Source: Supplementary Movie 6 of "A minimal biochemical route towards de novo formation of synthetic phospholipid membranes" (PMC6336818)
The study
The authors work without cells. They use a soluble mycobacterial enzyme, FadD10, which uses ATP to activate fatty acids, together with amine-bearing single-chain lipids (lysolipids), as a simplified lipid chemistry for artificial cells.

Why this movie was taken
It belongs to the microfluidics experiments. Giant vesicles made of a synthetic phospholipid (phospholipid 3), enclosing FadD10 (part of it labelled with Alexa Fluor 488) and ATP, are loaded into PDMS chambers. Precursor solution (lysolipid 4, sodium dodecanoate, ATP, MgCl2, HEPES pH 7.5) flows past and enters the chambers by diffusion, at 37 °C. Flow starts just after the first image; osmolarities were matched beforehand. Single grey panel, spinning disk confocal fluorescence, intensity on a logarithmic scale. Texas Red DHPE marks membrane and Alexa Fluor 488 marks enzyme; the channel shown is not stated for this movie (probably Texas Red). The dark angular area is not named. Frames 5 min apart, printed clock (h:min) 00:00 to 11:00. Scale bar 20 µm.

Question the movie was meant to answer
What, if anything, changes in the size, shape, number and fluorescence of the vesicles while precursors are supplied, and when?

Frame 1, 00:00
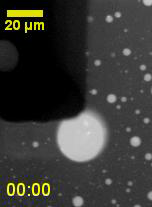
This is a cell-free model of membrane growth. FadD10 uses ATP to turn dodecanoate into dodecanoyl-AMP, releasing pyrophosphate; the amine of lysolipid 4 then attacks this adenylate, releasing AMP and joining the second chain through an amide bond. Dodecanoic acid can probably cross the bilayer, but ordinary lysolipids such as lauroyl lysophosphatidylcholine insert into the outer leaflet and do not flip inward over many hours (PMC10598287), so lysolipid 4 may load one side first. The two-chain product should stay in the membrane and add area. The experiment asks whether feeding these vesicles from outside makes them grow. Extra area would enlarge a sphere only if water and solute also entered; otherwise it should appear as wrinkles, tubes or buds. The precursors are also detergent-like, so leakage or lysis is possible.

At this point, before flow, the population is at its starting state. One giant vesicle, about 27 µm across, rests against the corner of the dark structure, probably PDMS, its outline cut off or flattened there. Around it lie many round vesicles, mostly a few micrometres wide. The large vesicle glows throughout its interior with no distinct rim, as enclosed Alexa Fluor 488-FadD10 would. This does not exclude Texas Red, because giant vesicles in the study's Texas Red movies look just as filled on this logarithmic scale, probably because they are packed with membrane. Its few brighter internal spots could be aggregates or enclosed vesicles. The weaker signal outside may be unencapsulated enzyme or out-of-focus light, exaggerated by that scale.

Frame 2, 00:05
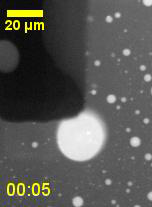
The vesicles have not measurably grown in the first five minutes of flow. The giant one is still about 27 µm across and rests in the same place, and its neighbours keep their sizes and nearly their positions. No tubes, buds or bursting are visible. Precursors may already have arrived, since small molecules diffuse tens of micrometres within seconds to minutes, though the distance from the flow channel is unknown. If so, the membranes have withstood this first exposure to detergent-like lipids, and any new phospholipid is still too little to see.

Everything is brighter, including the solution and the dark structure, so this is more likely a change in illumination, focus or scaling than enzyme activity or leakage. The outside signal shows no sign of washing out. One of the giant vesicle's internal spots has faded from view while another stays, and a few faint small vesicles have appeared, probably by moving through the focal plane. The dim disc within the dark structure remains unidentified.

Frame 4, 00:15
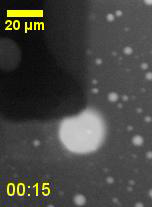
The giant vesicle may have started to deform or lose volume, but this could also be a change in optical section. Its profile holds until 00:10; by 00:15 it has narrowed from about 27 to 25–26 µm, and the side away from the wall has pulled in by about 3 µm and flattened slightly, more than the 1 µm drift shared by the vesicles and wall. Loss of water through an osmotic mismatch, or leakage caused by the detergent-like precursors, could do this. However, the whole field has blurred over the same step, and a faint halo remains around the retreated side, as expected if the plane now cuts the vesicle away from its widest level.

The smaller vesicles persist without clear swelling or shrinkage, so there is no sign of general lysis or growth. Vesicles and solution have dimmed together, while the deep part of the dark structure has not, so the drop in the giant vesicle is not good evidence that its enzyme has escaped; the falling solution signal may be the first unencapsulated material leaving the chamber. No buds or tubes show added membrane area.

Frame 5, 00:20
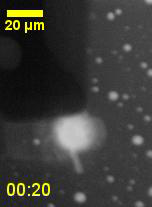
The giant vesicle is now clearly remodelling: it has put out a straight protrusion about 12 µm long and 3–4 µm wide, pointing away from the wall. Small neighbours remain compact and similarly sharp, so refocusing alone cannot explain this, and the narrowing at 00:15 was more probably real deformation.

Such a tube needs membrane area beyond that required to enclose the vesicle's volume. New phospholipid could supply it, but so could precursors inserting directly into the outer leaflet, which also favours outward curvature, or volume loss. The bright body has shrunk to about 22 µm and shifted along the wall, leaving a dimmer lobe near its former edge, so released area could suffice without synthesis. That lobe may be an out-of-plane part of the vesicle.

Diffuse haze beside the body could be leaked enzyme or membrane outside the plane. The small vesicles show no matching change, so this is not yet a population-wide response.

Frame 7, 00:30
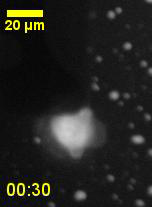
The giant vesicle keeps reshaping, and its membrane looks slack enough to move area between protrusions. By 00:25 the thin tube has shortened into a bud about twice as wide, and a second bud has pushed out past the wall corner. By 00:30 both are short, broad lobes continuous with a body that is now roughly 23 µm wide. Neither has visibly pinched off. Tubes that relax into lobes suggest changing tension or leaflet imbalance, probably as precursors insert and equilibrate; synthesis remains unproven.

The external fluorescence fades far more than the vesicles do, so unencapsulated labelled enzyme is probably washing out, though the logarithmic scale makes the loss hard to measure. That would mean that chamber exchange is well under way, while the vesicles have mostly kept their contents. The halo around the giant now stands out on both sides, favouring out-of-plane membrane over a leak.

One small neighbour has become oval, possibly the first sign of remodelling elsewhere; most are unchanged.

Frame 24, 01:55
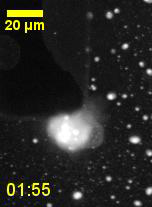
The giant vesicle folds its buds back and slowly rounds up, while internal structure becomes more distinct and many small vesicles lose their round shape. The bud away from the wall has shrunk to a blunt point by 00:45, and the body stays wedge-shaped until about 01:40, then is rounder and roughly 24 µm across at 01:55. Focus sharpens by 01:00 and then holds, so the bright round bodies, up to about 3 µm, that become clearer after that are probably a real change. Excess membrane may be folding inward as internal vesicles or stacks, but aggregates or pre-existing vesicles moving into the plane are possible.

The dim lobe on the open side now has a crisp edge and speckles, suggesting an attached compartment with less fluorescent material, or membrane spread flat on the glass. The halo on the opposite side vanished with refocusing, so it was probably blur, not membrane as I suggested. A hazy protrusion past the wall corner persists and spreads.

About two thirds of the small vesicles that can be followed, all round at the start, are now oval or paired, 1.2 to 1.7 times longer than wide, so the membranes respond beyond the giant vesicle. Budding would do this; because many lengthen along a similar direction, an optical contribution is possible. None clearly enlarges. The many new specks appear with the refocus, so they are not evidence of new vesicles.

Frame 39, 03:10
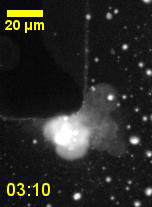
The giant vesicle has gone from rounding up to spreading outward, which is the strongest sign so far of net membrane gain. The hazy protrusion past the wall corner is already lengthening by 02:15 and gains a clear edge by 02:45, becoming a lobe about 18 µm wide. A blunt bud swells from the body away from the wall from about 02:30, and dim lobes spread over the open side, the outermost appearing between 03:00 and 03:10.

The bright body stays about 25 µm across while the vesicle's total footprint grows by about three quarters after 01:55, so it is not visibly spending itself. New phospholipid or inserted precursors could supply this area, but so could unfolding internal membrane, flattening or out-of-plane reserves. The lobes' dimness suggests thin or sparsely layered compartments, or dilute contents. One lobe overlaps a small vesicle without displacing it, so it may lie above or below it.

The small vesicles remain oval at most and do not clearly enlarge, so only the giant vesicle visibly spreads. The rounding at 01:55 was only a pause.

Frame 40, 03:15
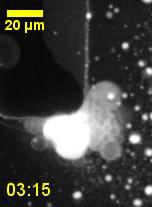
The giant vesicle's outgrowth now resolves into a foam-like cluster of thin-walled compartments, but this step probably reveals existing structure more than a burst of growth. The body turns uniformly bright while most small vesicles brighten little and some dim, and the wall and the dim disc within the dark structure sharpen, so the focal plane has probably shifted, perhaps with a display change. The lobe past the wall corner goes only from about 18 to 19 µm, and the body, about 27 µm wide in this brighter view, keeps its outline.

The open-side lobes contain round, dimmer compartments a few micrometres across, and one of about 11–12 µm has a brighter rim. A rimmed vesicle of about 9 µm also appears beside the body, near faint membrane along the wall. Such rims would fit Texas Red, but they do not exclude labelled enzyme: in a companion movie of the study, Alexa Fluor 488-FadD10 leaves the lumen of DOPC vesicles and gathers at their rims within half an hour of adding precursors. So the dye remains undecided, and the washout reading stands. Either way, the bright body may be a dense, multilayered reservoir unfolding into thin vesicles, with or without new phospholipid. Small vesicles still show no clear growth.

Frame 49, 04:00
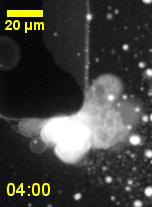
The giant vesicle's foam keeps expanding while its compartments rearrange, and the dense body has begun to feed it. The lobe past the wall corner advances about 4–5 µm beyond the shared drift, and from 03:40 a dim lobe emerges on the open side, reaching roughly 12 µm. The bright body stays about 27 µm wide and becomes cleft, but its brightest core loses over a fifth of its area while the moderately bright zone around it, including membrane along the wall, grows by about a tenth. Membrane is probably spreading outward from the reservoir, so the larger footprint does not by itself require net lipid gain. Synthesis could still be adding to it, and only one plane is visible.

Individual compartments are short-lived: the 11–12 µm one blurs by 03:20 and is unrecognisable by 03:30, when another rimmed compartment appears, itself lost by 03:40. Fusion, rupture or movement out of plane could each explain this. The remainder packs like a honeycomb with shared walls, suggesting crowded, adhering vesicles. Darker cavities within the corner lobe enlarge to about 5–6 µm, so water is probably entering or redistributing along with membrane. Small free vesicles remain largely unchanged.

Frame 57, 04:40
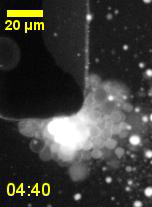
The giant vesicle's foam is coming apart into many separate round vesicles. Until 04:25 its compartments keep swapping places within a smooth outline, while thin round vesicles emerge along the dense body's flank. At 04:30 the dim open-side lobe bulges outward and then fades, and by 04:35 the foam's outline has become scalloped, with rounded vesicles of about 4–7 µm and dark gaps between them. A dim vesicle of about 11 µm has appeared beyond the body, and several near the edge shift or vanish by 04:40, so some have probably detached. The free vesicles and wall stay sharp, so refocusing is unlikely to explain this. Probably an enclosing membrane failed or adhesion weakened, releasing internal vesicles; detergent-like precursors could contribute.

The dense body is being spent faster than before: it narrows from about 27 to 24 µm, its bright area falls by about a third, and its outer lobe dims. Multiplication alone therefore does not prove synthesis. The released vesicles look filled rather than rimmed, as they would if they kept enclosed enzyme or were packed with membrane. Most neighbouring free vesicles remain nearly unchanged.

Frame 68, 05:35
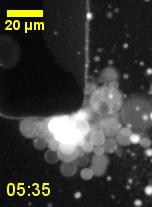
The giant vesicle's foam continues to separate into a loose cluster of round, probably tauter vesicles, so its membrane now encloses separate volumes rather than sharing one envelope. From 05:00 to 05:35 the flank sheds its honeycomb look, leaving spheres of about 6–9 µm, several with both rims and filled interiors. Isolated vesicles appear among the free ones at 05:10 and 05:25, then are gone from those places, which supports real detachment.

The corner lobe rounds into an 18 µm sphere that still holds smaller compartments. Beyond it, the dim lobe that bulged at 04:30 becomes a dim sphere about 19 µm across by about 05:00, sharpening later. It overlaps small vesicles without moving them, so it probably lies partly above or below them; swelling, fusion or drift into focus could explain it.

The dense body loses only about a tenth more of its bright area, so its spending has slowed; lipid gain would fit, but saturation could hide thinning. Small free vesicles begin to fade: several lose a fifth to a third of their displayed brightness without blurring, while a bright spot on the wall does not. Bleaching is therefore an unlikely cause. Detergent-like precursors may be removing their membrane or contents, though a shift in depth is possible.

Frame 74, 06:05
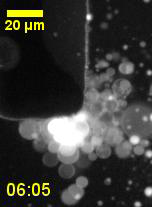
The giant vesicle's corner lobe comes apart, repeating on a smaller scale the break-up seen at 04:40. It is still a sphere about 18 µm across at 05:40, loses its outline by 05:45–05:50 as an oval vesicle emerges beside it, and by 06:05 is an open cluster of rounded compartments. Its enclosing membrane probably ruptured or peeled back, freeing vesicles already nested inside. This spreads existing membrane and needs no new synthesis at this moment. An 11 µm vesicle just beyond it, itself packed with smaller ones, moves outward intact, so the nesting continues to finer levels.

Elsewhere, a group of two or three vesicles leaves the foam between 05:45 and 05:50, then stays beside a small free vesicle, perhaps adhering to it. The 19 µm dim sphere shifts about 4 µm while the small vesicles overlapping it stay put, supporting separate depths. The dense body keeps its bright area, though saturation could hide its thinning. The small free vesicles go on fading and none clearly grows, so the population around the foam is declining rather than sharing its expansion.

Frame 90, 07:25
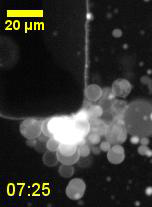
The giant vesicle's foam switches from break-up to relative calm: it sheds loose vesicles quickly, and the remainder packs into a more stable cluster. Most of the open corner group is gone by 06:20, leaving a rimmed vesicle of about 9 µm against the wall. That vesicle and the packed 11 µm one beside it then largely hold their places. The wall stays sharp, so detachment, drift or rupture is more likely than refocusing. Single vesicles seen briefly beyond the foam may be its released pieces.

The cluster separated earlier also changes: its smallest member fades from view by about 07:00, while the other two draw into one oval roughly 12–13 µm long. Fusion, or one sliding over the other, would both fit. A 9 µm vesicle at the foam's edge keeps a smaller partner overlapping it without merging, so contact alone does not cause rapid fusion here.

The dense body stays about 23 µm wide, and the foam no longer expands. Net growth is therefore not evident in this plane; exhausted enzyme or enclosed ATP and hidden synthesis cannot be distinguished. Meanwhile the small free vesicles are being lost: more than half of those prominent at 04:00 have faded or gone, and the survivors are much dimmer, although the signal on the wall holds. Dissolution or loss of contents is probable.

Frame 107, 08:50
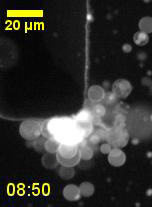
The giant vesicle's foam stays nearly steady, as at 07:25, while vesicles move around and past it. The detached oval separates abruptly between 07:40 and 07:45 into two touching round vesicles of about 9–10 µm that persist to 08:50. That argues against the fusion I allowed: they had probably only overlapped in depth.

Within the foam, a rimmed compartment of about 7–8 µm near the 19 µm sphere breaks into tiny beads at 08:10, but its outline comes back between 08:20 and 08:40, so it had not collapsed then. By 08:45 the outline is gone, leaving a gap with a few beads at 08:50. It may have fragmented or shifted out of the plane. From 07:40, vesicles reaching about 9–10 µm, one with bright nested contents, travel through the open chamber. They may be foam fragments, but their origin was not seen, so their arrival is not evidence of growth there.

The 19 µm sphere loses its crisp edge by 08:50 while the wall and nearby vesicles stay sharp, so it has probably shifted in depth. The saturated body remains about 23 µm wide, giving no visible sign of net growth. The detached pair holds its brightness while stationary small free vesicles keep fading, so the foam's offspring retain their fluorescent material better.

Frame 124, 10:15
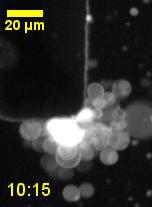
The dense body is probably being spent again, as its flank passes material to the foam without the cluster expanding. A bright rimmed bulge on the body's foam-facing side dims from about 09:30 and is gone by 10:00, narrowing the brightest area from about 24 to 21 µm. The neighbouring gap fills with small, packed compartments over the same period. Membrane probably peels off the dense stack into vesicles, which needs no new synthesis, although synthesis could be hidden within it.

Where beads were left earlier, rimmed compartments of about 6–7 µm now sit; they may have moved in or re-formed. At the foam's lower edge, a vesicle about 9–10 µm wide has an inner brighter patch that changes sides repeatedly but stays within its outline, suggesting a nested vesicle moving in a fluid lumen. A 6 µm vesicle beside it comes loose between 09:40 and 09:45, drifts about 5 µm in each of the next two intervals to reach the detached pair by 09:55, and is gone by 10:00. This is a whole vesicle leaving the foam intact.

The 19 µm sphere regains its crisp edge, supporting a depth shift. The detached pair keeps its size and most of its brightness, with no growth or fusion.

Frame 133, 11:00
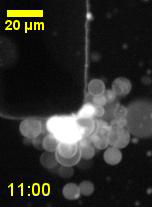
The dense body continues to delaminate slowly, now opening fluid-filled space along the flank where its bulge was lost. Beside the small bright lobe, the dim notch widens into a compartment roughly 8–9 µm across, bounded by nested curved rims that become distinct by 10:40. These rims suggest membrane layers separating as water enters between them, supporting the multilayered-reservoir idea. The saturated part stays about 21 µm wide, so any loss is small.

At the foam's far edge, two overlapping outlines give way to one round, speckled vesicle about 11 µm wide; fusion, nesting or a shift in depth would all fit. The lower vesicle moves about 2 µm outward, its inner patch still wandering and at times lost from view.

The detached pair does not grow, and the few stationary free vesicles left are faint. Over 11 hours, the giant vesicle has become a much larger cluster of compartments, consistent with phospholipid synthesis. The study's control fits this: with an unreactive lysolipid, vesicles form no such foam over 8 hours, and most fade after about five. Those vesicles were smaller, however, and no volumes are measured, so reservoir unfolding clearly contributes here and the synthetic share is unknown.

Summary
FadD10 inside the vesicles uses ATP to activate dodecanoate, and lysolipid 4 reacts with the adenylate to make two-chain phospholipid, which should stay in the membrane. Starting as a nearly smooth giant vesicle about 27 µm across (00:00), the membrane put out a tube at 00:20 and broad buds by 00:30, probably through precursor insertion or volume loss. By 01:00 many small neighbours had turned from round to oval. The giant vesicle rounded up by 01:55, then spread from about 02:15 into a foam of thin-walled compartments, clearly resolved at 03:15 and larger at 04:00. The foam broke into separate round vesicles around 04:35. Its corner lobe opened at 05:45–06:05, releasing nested ones. After about 06:20 the cluster was largely steady, losing some vesicles and rearranging others. The dense body, probably a multilayered reservoir, lost brightness from its core from 03:15, narrowed from about 27 µm at 04:00 to 24 µm at 04:40 and about 21 µm by 10:00. Unfolding therefore supplied some of the new vesicles; synthesis may have supplied more.

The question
The movie answers this partly. The giant vesicle changes shape from 00:15–00:20, expands mainly from 02:15 to 04:00, and becomes many vesicles from 04:35 to 06:05. By 11:00 its cluster spans over 60 µm, with compartments mostly 6–11 µm wide. Small free vesicles do not grow; they fade from about 04:40, and more than half of those prominent at 04:00 are lost by 07:25. Fluorescence cannot be measured reliably: the scale is logarithmic, display and focus jump at 03:15, and the dense body saturates. The channel is unstated; the authors' legend speaks of division while maintaining internal content and, unlike those of the growth and control movies, names no Texas Red, which suggests enzyme label. The study's control, with an unreactive lysolipid, shows no foam in 8 hours, whereas two reactive Texas Red movies show tubes followed by thin-walled vesicles. Reactive lysolipid therefore seems to be needed, but without volumes this movie cannot say how much area was newly made.

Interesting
1. Only the giant vesicle makes foam, although small ones in the same bath become oval. It may hold more stored membrane or more enzyme. Size alone is not the answer: vesicles under 10 µm make tubes and thin-walled spheres in a companion reactive movie. The difference is clear, the cause a guess. Imaging both labels in three dimensions before flow, then relating each vesicle's layers and enzyme to its growth, would test this.

2. Small free vesicles fade steadily after about 04:40, while a bright spot on the wall and the detached foam vesicles largely keep their signal, so bleaching is unlikely. Lipid might move to the giant cluster, but vesicles in the control also fade after about five hours with no foam to receive it, so dissolution by the precursors is the simpler explanation. Confidence is moderate, since depth shifts could contribute. Labelling the two populations with different lipid dyes would test transfer.

3. Foam twice opens into separate vesicles (04:35, 05:45–06:05), and one vesicle is followed leaving intact (09:45–09:55), resembling division without division machinery. An enclosing membrane probably fails and frees nested vesicles. I am fairly sure of the break-up, less of the mechanism. Faster volumetric imaging with a lumen dye would show rupture, and confirmed enzyme labelling would show whether offspring inherit FadD10.

